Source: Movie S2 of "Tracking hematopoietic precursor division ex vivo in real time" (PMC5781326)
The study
The authors sort blood-forming precursor cells from the bone marrow of Evi1-GFP reporter mice, film them dividing in culture, and test how culture conditions and gene changes affect the type of division.

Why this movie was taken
It is one of three example movies in the basic description of division in this system. The cells are GFP+ precursors sorted from Evi1-GFP mice (homozygous for the reporter in all imaging experiments) and plated in glass-bottomed dishes at 37 °C and 5% CO2. GFP is knocked into the Evi1 locus, and its brightness is used as a readout of stem cell activity. Wide-field microscopy, 40× objective; cells were revisited every 10 min over 24 h. The frames are one greyscale panel, presumably the GFP channel. There is no printed clock or scale bar, and 115 frames at 10 min would cover about 19 h, so the exact time span is unsure. The exact culture medium and the scored cell are not stated for this movie.

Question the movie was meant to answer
When a GFP+ cell divides, how does the GFP brightness of each daughter compare with that of the mother and of the other daughter?

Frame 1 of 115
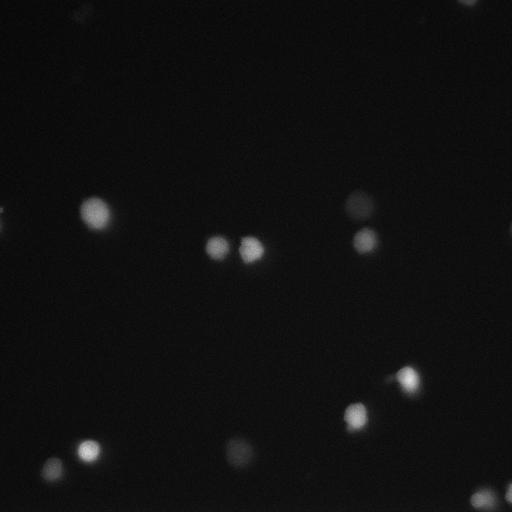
These are blood-forming precursors from mouse bone marrow, sorted because they transcribe Evi1, a transcription factor known from other work to sustain self-renewal in haematopoietic stem cells. GFP made from the Evi1 locus fills each cell, so brightness reports how actively the locus has been read over recent hours, blurred by GFP's own persistence. At division, freely diffusing GFP should be shared roughly by volume, leaving both daughters at about the mother's concentration. A lasting difference between daughters would therefore more likely come from different Evi1 transcription or GFP turnover after division. The experiment probes whether each division keeps both daughters in a stem-like state, one, or neither.

About a dozen cells are scattered singly or in loose pairs, mostly rounded, as expected of weakly adherent blood precursors. A few bulge at one side, and one bright cell extends a faint process, suggesting active cortex and probably motility. GFP already differs several-fold between cells, so the sorted population is not uniform, although the large, dim, soft-edged cells may partly be out of focus. No cell shows a cleavage furrow. The close pairs could be recent sisters or chance neighbours; their history before filming is unknown.

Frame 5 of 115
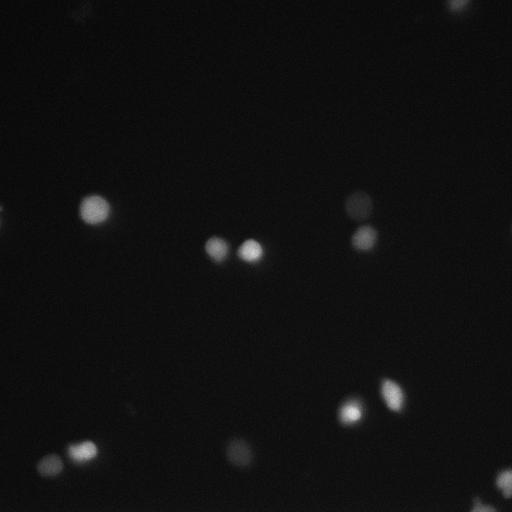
Over roughly 40 minutes the precursors crawl and reshape without dividing, probably driven by actomyosin at the cell cortex. The bright cell with the process keeps it for several time points while its body changes from round to spindle-shaped. It then loses the process, becomes oval and shifts toward the side where the process had been, which suits a leading protrusion better than a trailing tail, though one short move cannot settle it. Its bright neighbour rounds up, elongates, then compacts again, and another bright cell at the lower left has just lengthened. None of them forms a furrow that resolves into two daughters, so elongation alone should not be scored as division.

The compacted neighbour's brighter centre probably reflects a thicker cell or a focus change, since wide-field signal sums through depth, rather than new Evi1 transcription. The two large, dim cells barely move, and the several-fold GFP differences between cells persist, so they are stable on this timescale.

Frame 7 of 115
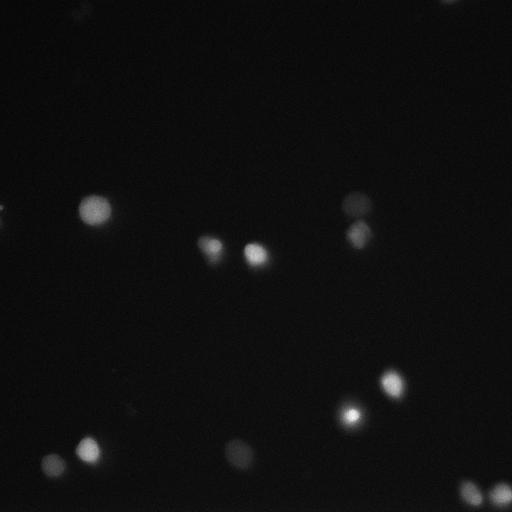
The precursors keep remodelling their cortex and crawling, and still none divides. The bright lower-left cell that had lengthened turns its long axis, pushes out a dim bulge and then compacts into one body, so its elongation was a motility shape and not early cytokinesis. The centre of the compact bright neighbour evens out and then becomes intense again within two time points. GFP synthesis and turnover should be too slow for that, so the reversal strengthens the view that cell thickness or focus sets this peak, not Evi1 transcription.

In the central pair, the dimmer cell now has a bright rounded part with fainter lobes beside it. This is probably a thick cell body with thinner protrusions, since no furrow separates two bodies. The two cells also move apart, showing that they are not tightly bound to each other. The two cells at the lower right were both already present at the edge, so their arrival is migration, not a birth.

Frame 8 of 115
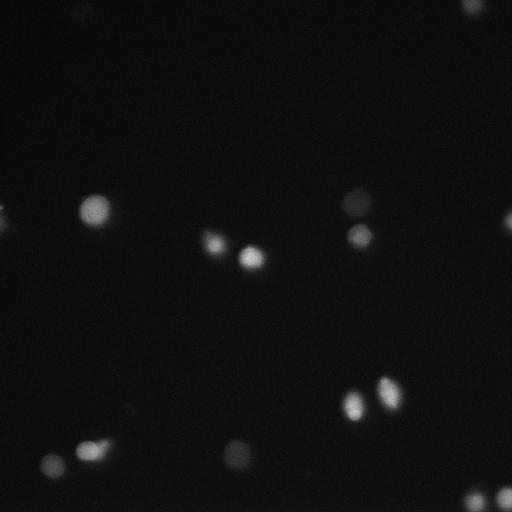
The precursors keep switching between rounded and polarised shapes within one 10-minute step, and none divides. The bright lower-left cell, compact a moment ago, now has a rounded body with a dimmer, fan-like extension on the side away from its neighbour. The body has hardly moved, so this is probably a thin protrusion freshly pushed out by actin; a retracting tail is possible. The constriction between the two parts resembles a furrow, but their unequal size and brightness do not suggest two daughters.

The cell with the intense centre stretches into an oval and its peak fades, as expected if the same GFP spreads through a longer, thinner body, though focus may contribute. Its bright neighbour lengthens too. In the central pair, the dimmer cell draws in most of its lobes, supporting their reading as protrusions, and the two cells move closer again. Cells appearing at the top and right edges are entering the field, not newborn.

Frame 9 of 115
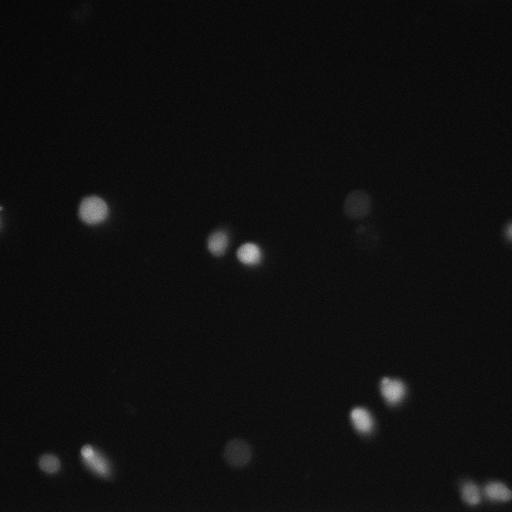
One precursor has probably died by lysis: the moderately bright cell below the large dim one drops, within one 10-minute step, to a barely visible ghost with a small residual spot. Normal GFP turnover takes hours, and division would leave two fluorescent bodies, so sudden membrane rupture that releases soluble GFP fits best. Its neighbour stays as dim as before, so illumination did not fail; detachment or a focus change is less likely because the faint remnant stays almost in place. The loss therefore says nothing about Evi1 transcription, and the trigger is not visible.

The other precursors continue to remodel. The lower-left cell has replaced its fan with a long body ending in a small bright knob, so the earlier constriction was indeed not a furrow. One bright cell at the right rounds up with a similar knob, probably a bleb or retracting protrusion and too small to be a daughter. The dimmer central cell becomes a smooth oval. No division is visible.

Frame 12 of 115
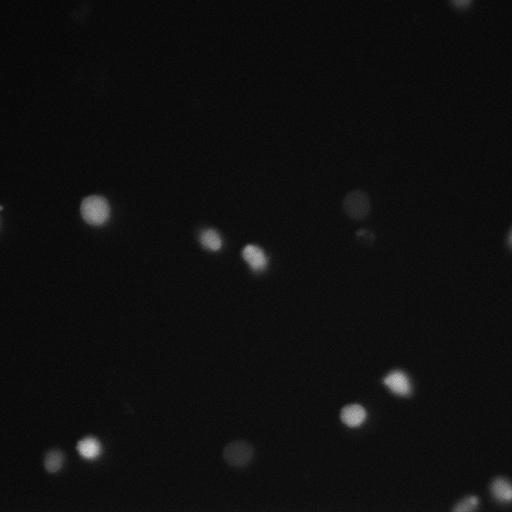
The precursors spend these three time points cycling through protrusion and retraction, and none divides. The lower-left cell first throws out a forked extension beside its rounded knob, then within ten minutes pulls everything into one compact, brighter sphere, which it keeps in the next frame. The brightening fits the same GFP stacked into a thicker body. Cells also round up before mitosis, so this one deserves watching, but it has compacted and spread again before.

At the right, the upper cell's knob thins into a short process and is then drawn back to a blunt point, supporting a protrusion or retraction remnant over a daughter. Its neighbour briefly shows an intense centre, becomes pointed, then rounds. The central cells come almost into contact and separate again, so the encounter is transient.

The ghost stays as faint fragments and does not recover its fluorescence, strengthening the case for death, though slight sharpening suggests focus affects its outline. The large dim cells remain stable in brightness.

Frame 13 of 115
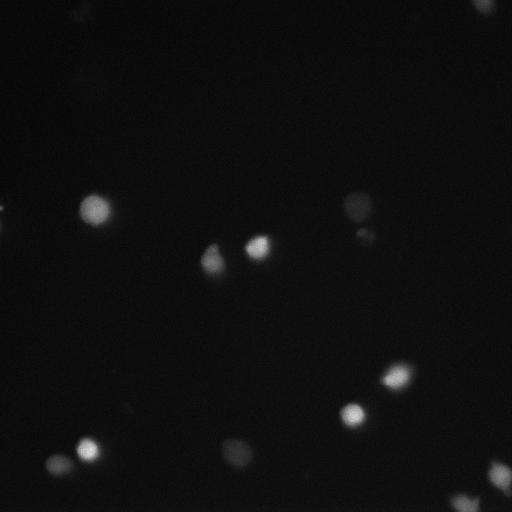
The precursors keep crawling, and one now shows a clear front-to-rear polarity. The dimmer central cell has moved nearly a cell length in one step and is teardrop-shaped, with its broad end toward the direction of travel and its narrow tip behind. This fits amoeboid migration with a contracting rear, probably myosin-driven like the uropod of other blood cells, though one step cannot rule out a fresh side protrusion. Its partner moves the opposite way and compacts, so the pair are again not travelling together.

GFP intensity again follows shape: the teardrop cell dims as it spreads, while the partner and the lower cell of the right-hand pair brighten as they compact. Thickness or focus explains this better than Evi1 transcription.

The bright lower-left cell stays spherical and slightly tighter for another time point. That is compatible with mitotic rounding but does not show it, as no chromosome marker is present and no furrow has formed. Its dim neighbour merely lengthens.

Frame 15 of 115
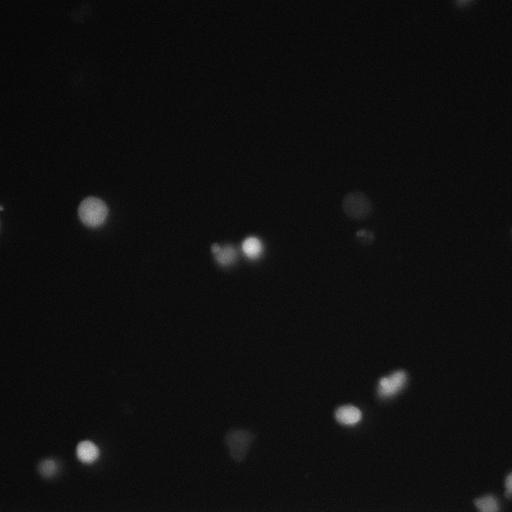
The dimmer central precursor turns back toward its partner, and the two end almost touching. It first moves toward its former narrow tip, which weakens my reading of that tip as a uropod. It then advances to the partner with a small rounded knob trailing close to where the tip had been. The cell may be pivoting around a sticky attachment site; a bleb is also possible, and the knob is too small and unequal to suggest a daughter. The partner briefly points toward it, then rounds up.

The large dim cell near the bottom changes from round to wedge-shaped while staying dim. It is therefore probably a living cell with an active cortex and low Evi1 reporter, not an inert body.

The upper right cell draws its knob against a lengthening body as its neighbour becomes oval. The lower-left cell stays rounded but loosens and dims slightly, giving no added support for mitosis. No furrow produces daughters.

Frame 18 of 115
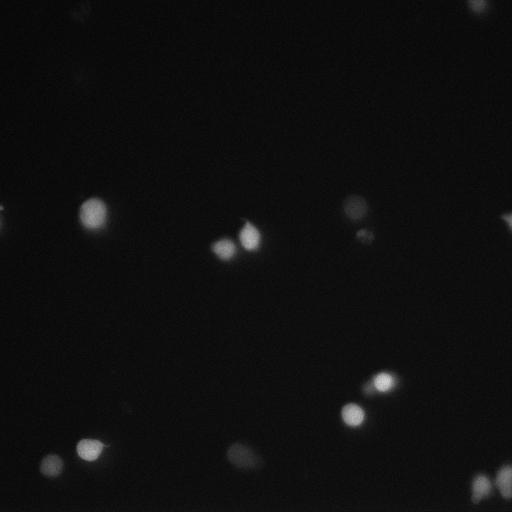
The precursors keep remodelling without dividing, and the lower-left cell's long rounding now looks like a pause in motility, not mitosis. Having stayed round for about an hour, it becomes oval and carries a thin process, with no furrow. The process could be a new filopodium-like extension or a retraction fibre.

In the central pair, the dimmer cell loses its knob within one step, which fits a bleb or retracting protrusion better than a daughter. Its partner leaves the spherical state, turns angular and then draws out to a fine tip. As one compacts and the other spreads, their GFP intensities converge within 30 minutes. That is probably thickness and focus again, so fair sister comparisons would need integrated signal or similarly shaped cells.

The upper right-hand cell compacts, then shows a dim fan toward its neighbour, probably a thin lamella. The large dim upper cell briefly becomes lobed before rounding again, so it too is probably alive with low reporter. The ghost's fragments remain faint.

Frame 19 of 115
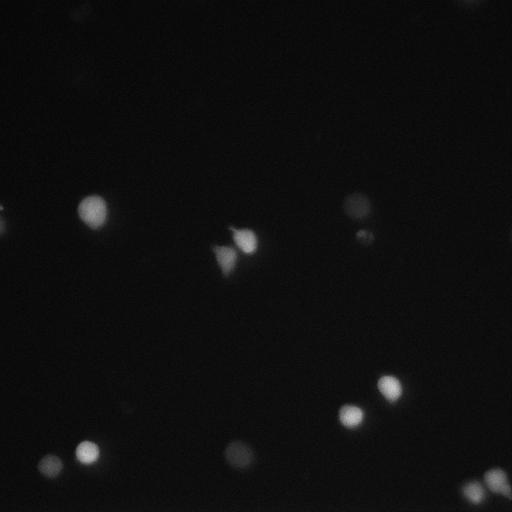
The precursors withdraw some protrusions and extend others within this 10-minute step, and none divides. The upper right-hand cell loses its dim fan and becomes a single egg-shaped body slightly farther from that side, so the fan was more likely a trailing part being pulled in than the leading lamella I suggested. The lower-left cell rounds up again as its thin process disappears, and its body shifts slightly away from it, which favours a retraction fibre over an exploring filopodium.

In the central pair, the dimmer cell flattens from an oval into an angular, pointed shape and dims, while its compact partner stays bright. Their GFP intensities, similar a moment ago, diverge again, too quickly for a change in Evi1 transcription and as expected from cell spreading. The partner's fine process now emerges at a different place, so its tip is probably not anchored to one fixed site.

The large dim cell near the bottom rounds up again, and the ghost's fragments persist.

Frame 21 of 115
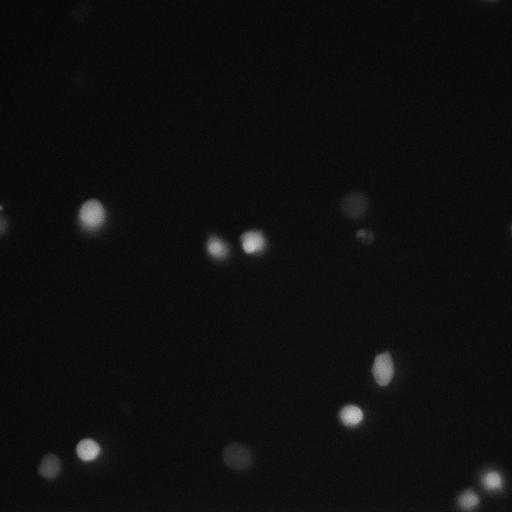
The precursors are still crawling and reshaping, and the central pair again fails to hold together: over about 20 minutes both cells draw in their points and move apart. The partner loses its fine process and shifts away from the side it came from, which favours a trailing retraction fibre over an exploring filopodium. The dimmer cell goes from a flat, angular shape to a small, compact body with a brighter centre, so thickness or focus again explains its gain better than new Evi1 transcription.

The upper right-hand cell lengthens, then swings its long axis through a large angle as it moves away from its neighbour, ending with small points at its advancing end. This suggests rapid repolarisation, probably by rebuilding actin at a new front, and not an anaphase-like elongation, since no furrow follows. Its neighbour stays round and almost still, so motility varies between cells of similar GFP brightness. No division occurs.

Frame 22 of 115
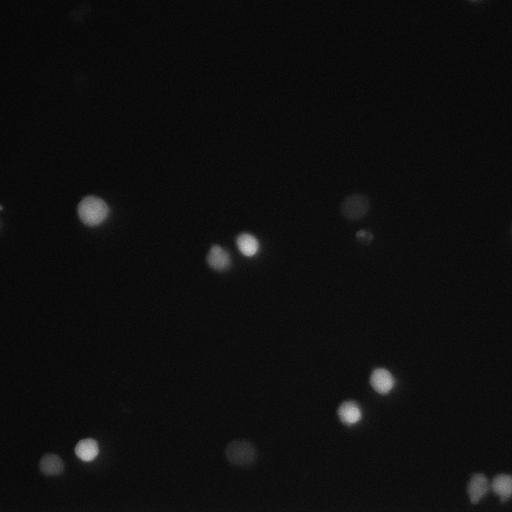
The precursors keep crawling and changing shape, but none divides in this 10-minute step. The upper right-hand cell abandons its elongated form: its small points disappear, and it rounds up, brightens and shifts back toward its neighbour. That weakens my reading of the points as a new advancing front; they were probably a short-lived protrusion that failed to hold, or a retracting part. Rounding is compatible with mitotic entry, but this cell has rounded before.

In the central pair, the dimmer cell moves about half a cell width and spreads, leaving a blunt point on the side it came from, probably its rear. Its compact GFP peak is lost as it spreads, again fitting thickness or focus over Evi1 transcription. The partner tightens into a smooth oval, and the gap narrows.

The two lower-right cells also lose their intense centres, each acquiring a small tail as they shift; which is which is uncertain. The isolated bright cell at the left becomes rounder and more evenly lit, though focus probably contributes.

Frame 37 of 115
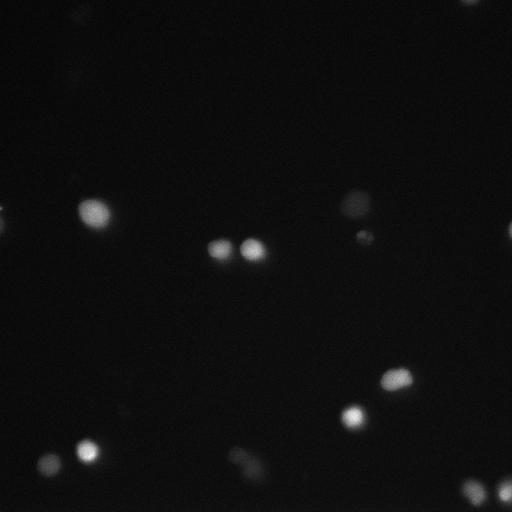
The large dim precursor near the bottom stretches out but does not visibly divide. Over this two-and-a-half-hour interval it tilts and bulges, and for the last 30 minutes it carries two lobes with a waist between them while their axis turns. Late cytokinesis, with an actomyosin ring pinching the cell, could look like this. The lobes are very unequal, however: where they can be separated, the smaller holds only about a quarter of the cell's GFP signal. They also stay joined, and this cell has been wedge-shaped before. A polarised motile cell with a thick body and a large protrusion is therefore more likely. The cell's total signal stays nearly constant, as expected if the same GFP is only redistributed.

The upper right-hand cell, rounded or oval for most of the interval, has just lengthened with a slight waist. Anaphase elongation is possible, but it has stretched and recovered before.

The isolated left cell pushes out and withdraws a bulge, showing its cortex is active too. The central cells repeatedly come close and part, and the dimmer one again brightens as it compacts, consistent with thickness or focus.

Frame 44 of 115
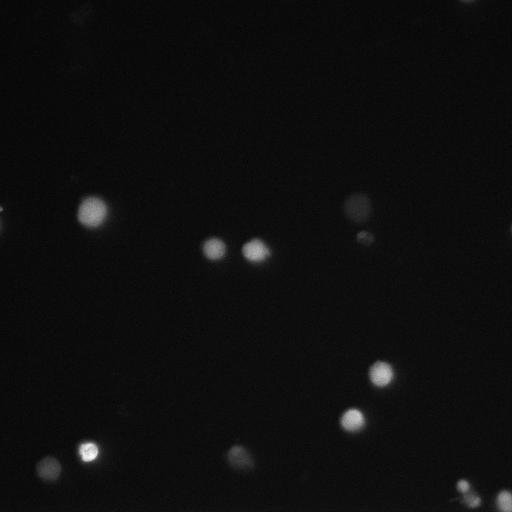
Three precursors condense within about 20 minutes, probably as an early step of dying. The large dim cell near the bottom first pulls its two lobes further apart until only a neck joins them, holds this for about 40 minutes, then draws everything into one compact, mottled body. Its bright area falls by almost half while its total GFP signal hardly changes, so this is shrinkage and not newly made reporter. No second cell separates, which leaves no sign of a completed division.

The precursor in the lower-right corner becomes lobed, then resolves into two small, unequal bodies joined by a narrow neck, with a fine process. One body is much brighter than the other, whereas cytokinesis should leave soluble GFP at similar concentration on both sides, so apoptotic fragmentation or a contracted cell is likelier.

The bright lower-left cell has just become smaller, brighter and uneven, again with little change in total signal. Cortical contraction or early apoptotic shrinkage would concentrate its GFP in this way; sharper focus may contribute.

The upper right-hand cell shortens and rounds without splitting, so its elongation was not anaphase. Its neighbour pushes out a dim lobe and withdraws it by the next time point.

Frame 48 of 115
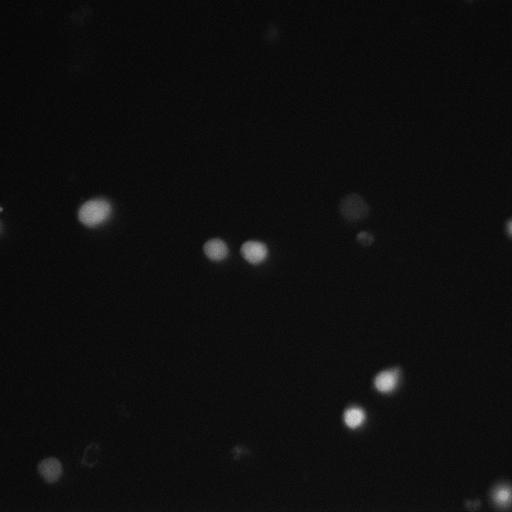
Three precursors rupture within about 20 minutes of one another, each after a phase of shrinkage. The large dim cell near the bottom and the lower-right corner cell first swell back: the compact body loosens into a diffuse disc, and the corner cell's two bodies rejoin as one mottled oval. In the next 10-minute step both lose most of their GFP together and leave faint fragments.

The bright lower-left cell shows the longest sequence. After its abrupt shrinkage, GFP is displaced into an uneven shell around a dark interior, probably a vacuole or a nucleus excluding it, and about 15% of the signal is already gone. The cell then swells and pushes out a large bleb, and within one further step loses about nine-tenths of what is left, fading to a thin ghost outline. Shrinkage, then swelling or blebbing, then lysis fits apoptosis ending in secondary necrosis, the usual outcome in culture when no phagocyte clears the dying cell (PMC5216131), though no death marker is present here.

Survivors keep their GFP, so failed illumination is excluded, and these losses say nothing about Evi1 transcription. Culture stress, light damage or missing survival signals could be responsible. The dimmer central cell only stretches and rounds again; none divides.

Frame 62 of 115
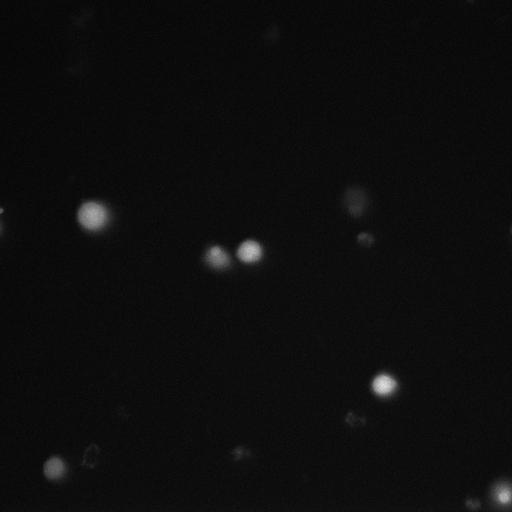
The lower cell of the right-hand pair dies, probably by apoptosis ending in rupture. Compact and intense at first, within 10 minutes it becomes lumpy with dark pockets, then an uneven shell with a small bleb. It loses about a sixth of its signal over the next half hour and nearly all the rest in a single step 50 minutes after the start, leaving faint fragments. This repeats the lower-left cell's sequence, so the GFP loss again reports membrane failure and not Evi1 silencing. Its neighbour keeps reshaping at similar brightness, so proximity to a dying cell is not enough to kill it.

The central cells both become lobed, then the partner rounds up. The dimmer one shows a small round bright spot within a hazier body, which merges into a compact cell and reappears in a different place over about an hour. A lobe folded over the body and seen end-on is likely; an inclusion or early death is possible, but nothing separates as a daughter.

The isolated left cell lengthens, then stays large and round for the last 50 minutes. It may be preparing for mitosis, but no furrow appears. The dim lower-left cell compacts and brightens: its peak rises by about a third but its total signal by only about 15%, so most of the gain is concentration, with focus or some new GFP possibly adding to it.

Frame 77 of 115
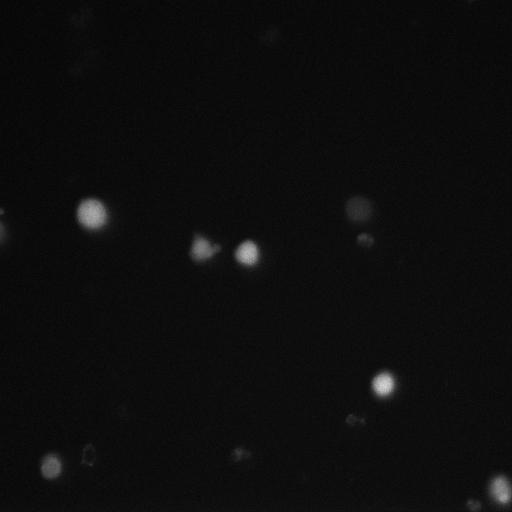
The dimmer central precursor stays motile, and its bright spot now looks like the knob of a uropod-like rear, tipped over the body and seen end-on. Over about two and a half hours the cell nearly touches its partner with its narrow end facing away, swings off with that end behind, shows a small bright spot within a diffuse body, then moves away with a knob on the partner's side. The knob tends to trail, which revives the uropod reading I had weakened and makes an inclusion or early death less likely. Myosin contraction probably maintains it, although sampled positions cannot exclude repeated protrusions.

The isolated left cell stays large and almost round. Such prolonged rounding is long for normal mitosis, so reduced motility or growth before division seems likelier; mitotic arrest remains possible. The surviving bright right-hand cell has also become round and nearly still. No further death or division is visible, and the survivors broadly keep their GFP ranking, suggesting no large shift in reporter level.

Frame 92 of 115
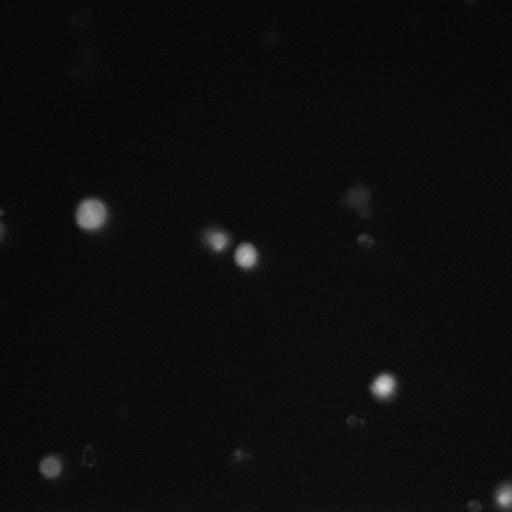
A fast, low-reporter cell crosses the whole field in about 50 minutes, showing how much faster some cells in this dish can crawl than the settled precursors. It enters from the right edge as a round cell, passes the old ghost, squeezes against the central partner as a thin crescent, rounds the pair, and heads left as a stretched cell with a knob behind before it is gone. It covers several cell diameters in each of its longest 10-minute steps, in keeping with amoeboid migration. It is a visitor and not a daughter, and the partner keeps its shape and GFP.

The dimmer central precursor keeps crawling along one side of its nearly stationary partner, touching it repeatedly over about two and a half hours without staying bound. Its knob sits behind it during one approach and its bright spot faces the partner as it backs away, but a thin spur lies on the advancing side in between, so a permanent uropod looks less certain than I suggested; rapid repolarisation fits as well.

The upper dim cell, round earlier, also crawls and grows lobes. It overlaps the old ghost and moves off, leaving it in place, so it shows no engulfment.

The left cell has now been round for several hours, too long for mitosis itself. Its total GFP is about 15% above its level in the first hours, while the central pair's is unchanged, so growth before division is likely. No death or division occurs.

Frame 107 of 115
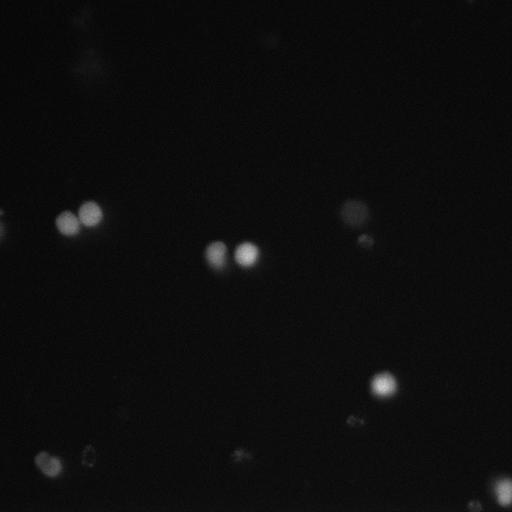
The isolated left precursor completes the first convincing division here. It becomes slightly oval, and in the next 10-minute step two rounded daughters lie side by side where it was. They stay in contact for more than an hour while their axis shifts, so an abscission bridge or adhesion may still hold them; abscission itself cannot be seen. Their diameters are about 78% and 85% of the mother's, so together they roughly account for its volume, and their summed GFP signal equals hers.

The split is slightly unequal in size: the smaller daughter holds about 45% of the pair's GFP and the larger about 55%, a share that stays steady whenever both are sharp. Their brightness for a given thickness is nearly the same, and each looks about four-fifths as bright as the mother, as expected when soluble GFP is shared by volume and wide-field light passes through thinner cells. The division therefore looks symmetric in reporter concentration so far, but inherited GFP could hide an early difference in Evi1 transcription. The mother's long rounding was probably mostly growth before mitosis.

The central partner briefly becomes two-lobed but recovers, so it did not divide. The dim lower-left cell turns uneven, then unequally lobed, at constant total signal. It shows none of the rise in projected area that the left cell's division produced, so blebbing or a motile shape is likelier than division.

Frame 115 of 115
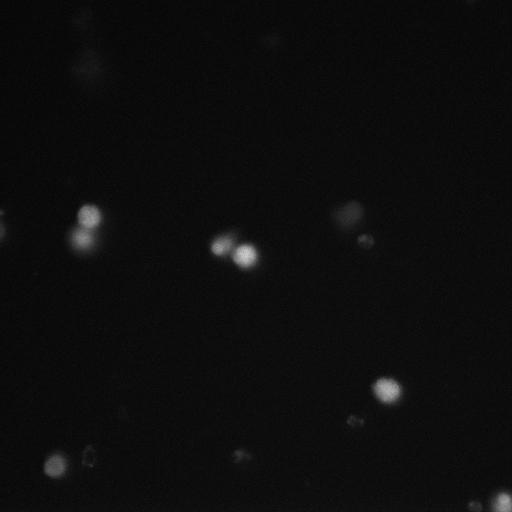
The two daughters of the left precursor stay together for another 80 minutes, bringing their contact to about two and a half hours, but they roll around each other in depth. From side by side, one becomes a broad haze behind its sharp sister, then almost vanishes behind it, and re-emerges on another side, still blurred. A lingering midbody bridge or adhesion could tether them. The single bright disc is therefore two overlapping cells, not fusion or GFP gain: it is brighter and narrower than the mother was, while the pair's total signal stays within a few per cent. The final dimmer daughter is out of focus, and its share of the pair's signal is about what it was at birth. The division still looks symmetric in reporter concentration, though later divergence in Evi1 transcription remains untested.

The dimmer central cell loses its knob while touching its partner, then forms it again, supporting a dynamic protrusion over a fixed inclusion.

The dim lower-left cell alternates between two lobes and one, ending round and fluorescent at unchanged total signal. This argues against early death, and reversible blebbing is likely. Two stacked daughters are unlikely, because its final disc is as wide and as bright as the single cell was hours before, whereas the stacked left-hand sisters gave a narrower, brighter disc. No further division is convincing.

